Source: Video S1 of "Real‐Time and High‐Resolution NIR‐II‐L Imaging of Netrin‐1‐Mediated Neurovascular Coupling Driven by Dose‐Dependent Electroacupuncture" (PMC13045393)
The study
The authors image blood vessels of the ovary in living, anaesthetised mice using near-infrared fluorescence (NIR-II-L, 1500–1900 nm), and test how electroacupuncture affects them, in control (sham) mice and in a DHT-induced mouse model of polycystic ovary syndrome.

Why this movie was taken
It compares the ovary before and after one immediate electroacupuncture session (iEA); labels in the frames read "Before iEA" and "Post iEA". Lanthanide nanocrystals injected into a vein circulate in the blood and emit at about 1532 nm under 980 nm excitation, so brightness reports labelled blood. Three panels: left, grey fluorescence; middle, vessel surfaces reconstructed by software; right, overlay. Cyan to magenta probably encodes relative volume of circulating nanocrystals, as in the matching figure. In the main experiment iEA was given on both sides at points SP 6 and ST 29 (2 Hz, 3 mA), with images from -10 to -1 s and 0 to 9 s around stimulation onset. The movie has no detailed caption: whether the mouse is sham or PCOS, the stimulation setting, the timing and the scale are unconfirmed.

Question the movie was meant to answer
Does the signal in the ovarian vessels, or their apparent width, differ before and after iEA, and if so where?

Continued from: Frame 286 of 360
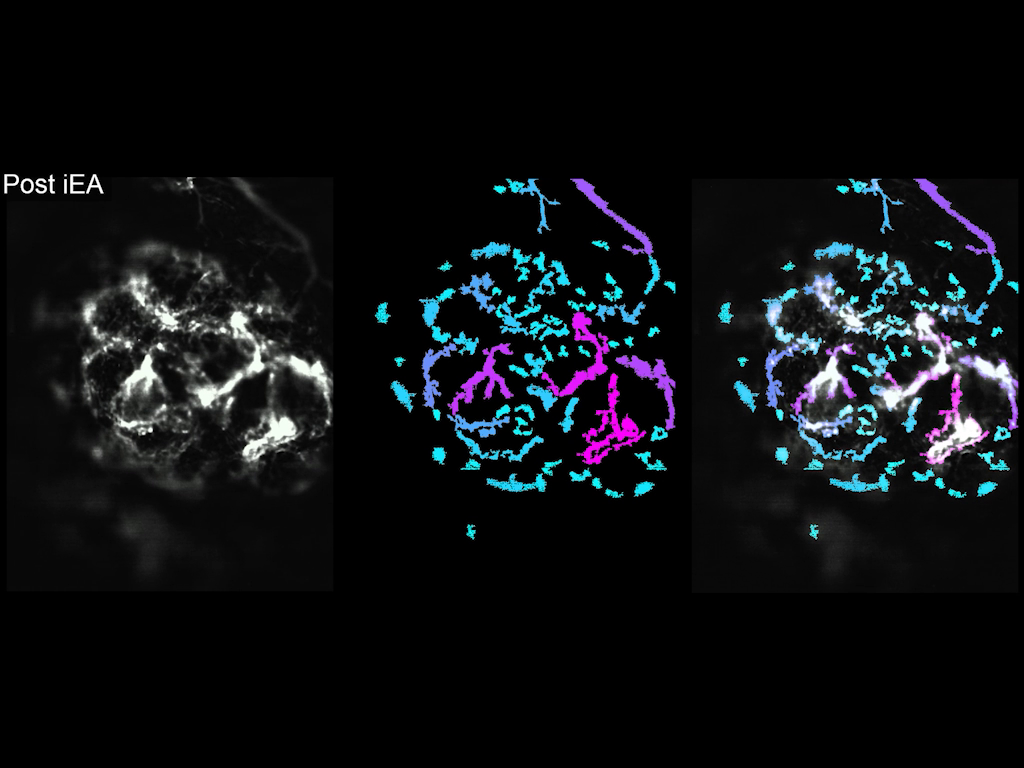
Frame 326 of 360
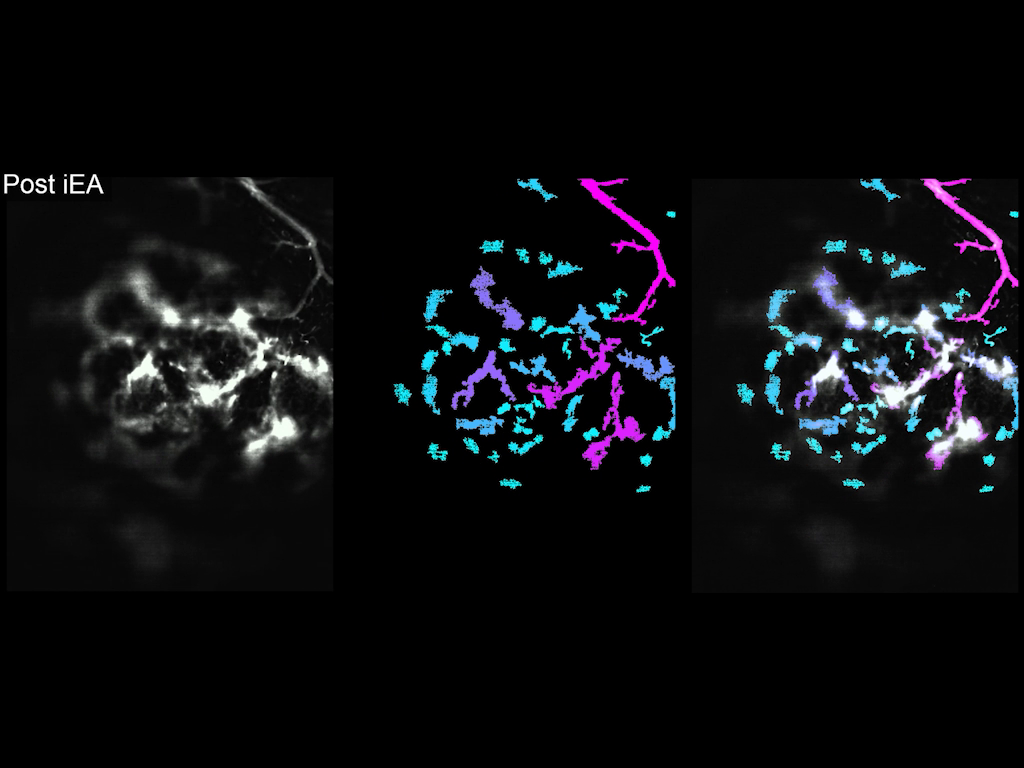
The ovary goes on brightening for most of this interval, then shifts or tilts to another depth over two successive images. Before the shift, nanocrystal signal over the organ rises by about another fifth and the upper rings by more than a third, while the layout and sharpness hold, so this part is hard to explain by focus alone. The trunk and arch are too saturated for a true calibre to be read.

The capillary nets around the upper and outer rounded areas then dissolve into soft, broad rings, and the ovary's signal falls by about a quarter. Blurring on that side mimics dilation, while loss of fine vessels there mimics closure; neither is a safe reading. The drop also shows that a large displacement can change the signal strongly.

At the same step, the long vessel beyond the ovary becomes sharp, shows short side branches and can be followed curving toward the trunk's upper end. It may be an ovarian artery or vein reaching the organ, though it could simply pass over it. The opposite change at the upper rim favours tilt or depth change.

The outer vessel reaches the top mapped value before this step, although its nanocrystal signal remains far weaker than the trunk's, so the value probably follows traced size more than brightness.

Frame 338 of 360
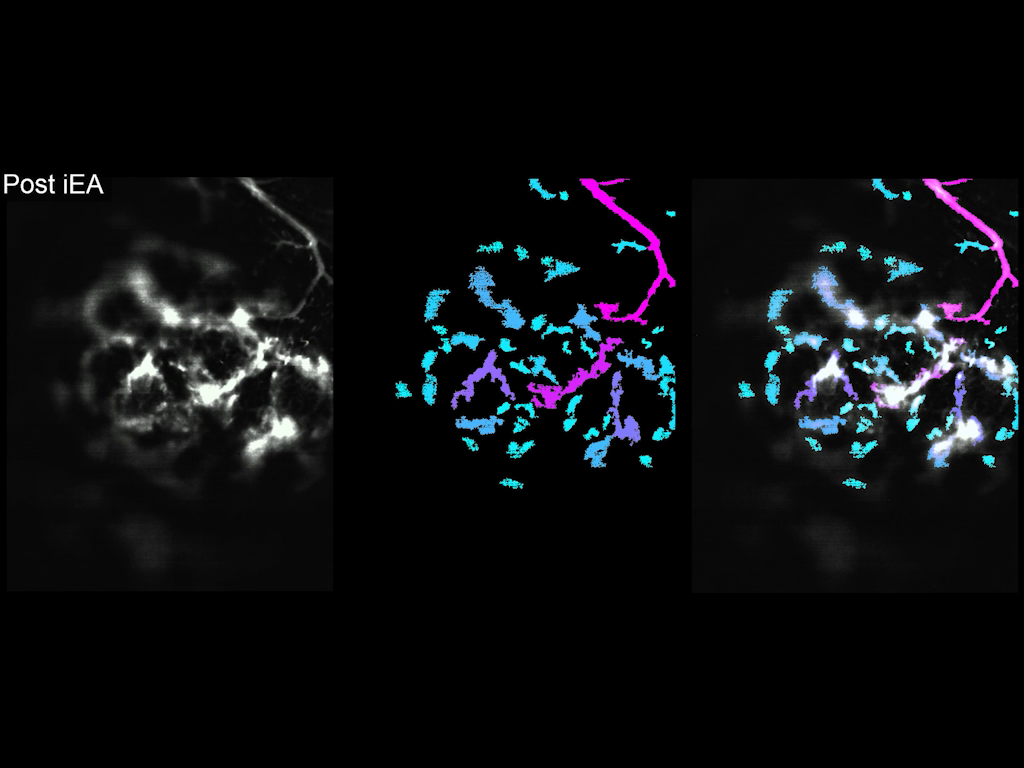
The ovary's blood supply shows no lasting change here. The trunk, fan, fork and outer vessel keep their course, and the upper and outer follicle-sized areas keep the soft rings left by the last shift, so the tissue stays near that depth.

In one image midway, nanocrystal signal over the ovary dips by about a sixth and then returns almost completely. Trunk, fan, rings and focus weaken together and blur further, while the vessel beyond the ovary holds its signal. Constriction across the ovary would not be expected to blur vessels, and weaker excitation should have dimmed the outer vessel too, so the tissue most likely moved a little further along the same displacement and came back. Breathing or gut movement could cause this.

The branch to the intense focus falls in mapped value as its lower lobe splits off, and stays low after the raw signal recovers. The curved vessel at the upper ring also stays lower, even after its pieces rejoin, so connectivity alone does not set the map; small differences in traced size may matter too. Neither drop shows lasting loss of blood.

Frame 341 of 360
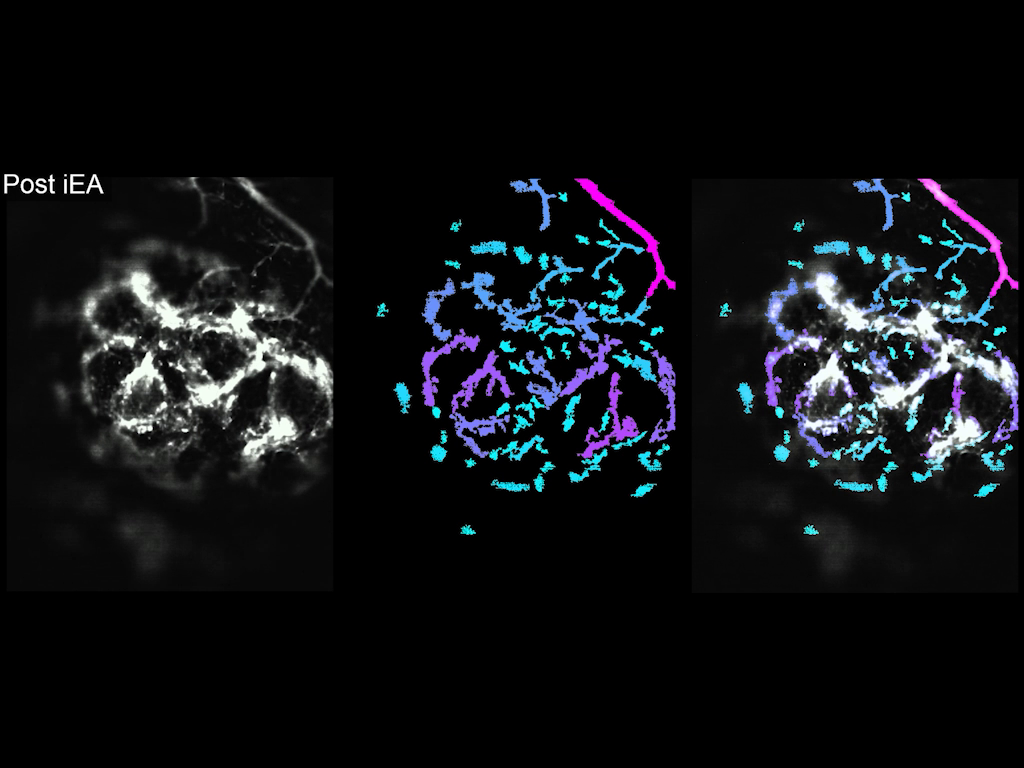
The ovary returns toward the view it had before the brief shift, and is slightly brighter than it was then. In a single image step, nanocrystal signal again resolves as fine vessels around the central and fan-side rounded areas and the upper ring strengthens. The second vessel beyond the ovary and the thin branches between the long outer vessel and the trunk region were visible before the shift, so they reappear and are not newly filled.

Soft rings still lie beneath the sharp detail, and the image resembles a mixture of the shifted and earlier views. The ovary therefore probably moved back while this image was being collected, or several depths were combined in it.

Sudden hyperaemia could also brighten the trunk and fan and fill capillaries, but it would not restore the same earlier pattern so closely, no filling front advances, and the outer vessel does not widen. The small excess over the earlier level fits the slow rise that preceded the shift.

The trunk's mapped value falls despite stronger raw signal, so the denser map is not evidence of recruitment by iEA.

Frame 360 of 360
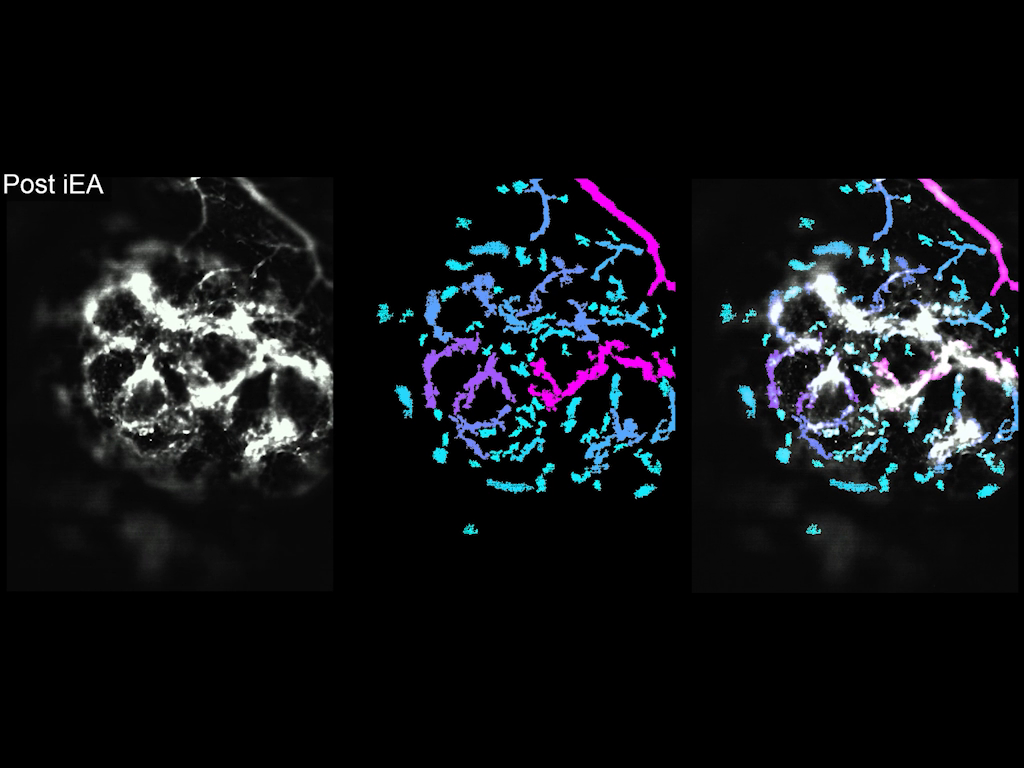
The ovary ends the movie far brighter than at baseline, with its main vessels full. Most of the gain here comes early: nanocrystal signal strengthens in the upper ring, whose follicle-sized wall becomes crisper, and less in the trunk; both then hold. The second vessel beyond the ovary sharpens while the long outer vessel briefly softens, completing the return to the view before the brief shift. At that nearly matched view the ovary is brighter than before the shift, so its slow rise has continued. The trunk looks fuller, but saturation makes its true width uncertain.

The trunk jumps to the top mapped value as its pieces join and stays there, whereas the branch to the focus falls after splitting despite a bright focus. The upper ring peaks only while joined to the vessel below, with no matching raw surge.

Signal over the whole ovary is now about three and a half times its baseline mean, while tissue outside the ovary is unchanged. This exceeds the effect of any baseline focus change, so more labelled blood in the viewed vessels is a leading possibility. A shift toward the surface, with less absorbing tissue or fluid above, could add to it. The visible vessels differ too much to call the layout unchanged, and the movie does not establish dilation, recruitment or faster flow.

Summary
The ovary receives blood through hilar arteries that branch into its cortex (PMC4276811). Capillary sheaths around follicles stay in the theca until ovulation (PMC1459163), and sympathetic nerves constrict the arterioles. Here nanocrystals were already filling trunks and loops around dark, follicle-sized areas at frame 1. Before iEA (to about frame 136), central and rim vessels traded sharpness, as at frame 112, through tissue displacement or refocusing, while signal summed over the ovary changed little. The ovary slid sideways around the change of label (frames 131–137), yet the first view after iEA matched the last sharp baseline view. From about frame 172 the trunk brightened, and from about frame 186 the whole ovary rose above its baseline range, climbing in small steps. A strong fan, the arch, upper rings and vessels beyond the ovary followed. A brief displacement (frames 321–340) dimmed and blurred much of the ovary, then the earlier view returned brighter still. By frame 360 total signal was about three and a half times the baseline mean. No filling front appeared.

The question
Yes for signal: it is clearly higher after iEA in the trunk, fork, arch, fan and upper rings, but not at once, and the lower rim loses fine detail. Baseline focus changes altered total signal by about a tenth either way, and tissue outside the ovary and the background stayed flat, so ordinary refocusing or a display-gain change does not explain the rise. More labelled blood would fit; known rat work reports that low-frequency stimulation raises ovarian blood flow through sympathetic nerves (PMC1175857). But the ovary also moved, and the later large displacement cut signal by over a third, so a shift toward the surface could contribute, since tissue water absorbs much of this light. Width is less certain: the trunk broadens early while the neighbouring fork branch stays thin, arguing against simple blur, but saturation makes the trunk and arch widths unreliable. Mapped values depend partly on piece size. With no sham stimulation, timing or matched depth, iEA cannot be named as the cause.

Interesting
1. Follicle-sized areas differ in their vessels: a strong vessel fans out over one, while upper areas carry bright rings. This could reflect follicle stage, or corpora lutea. I am fairly sure of the difference in view, unsure of its cause. Depth-matched stacks, then histology of the same ovary with endothelial and theca markers, would test it.

2. The rise is gradual and begins in the trunk before the fan and rings brighten. That order would suit upstream arteriolar dilation followed by downstream filling, but slow tilt could expose them in the same order. The order is clear, its cause is a guess. Unsaturated stacks with flow-speed imaging, and sham stimulation, would separate these.

3. The long outer vessel, with side branches, curves toward the trunk at frame 326; a second vessel lies beside it. Neither was seen at baseline. They may be an artery–vein pair serving the ovary. Confidence is low, since they may simply cross over. Flow-direction imaging and artery and vein markers would test it.

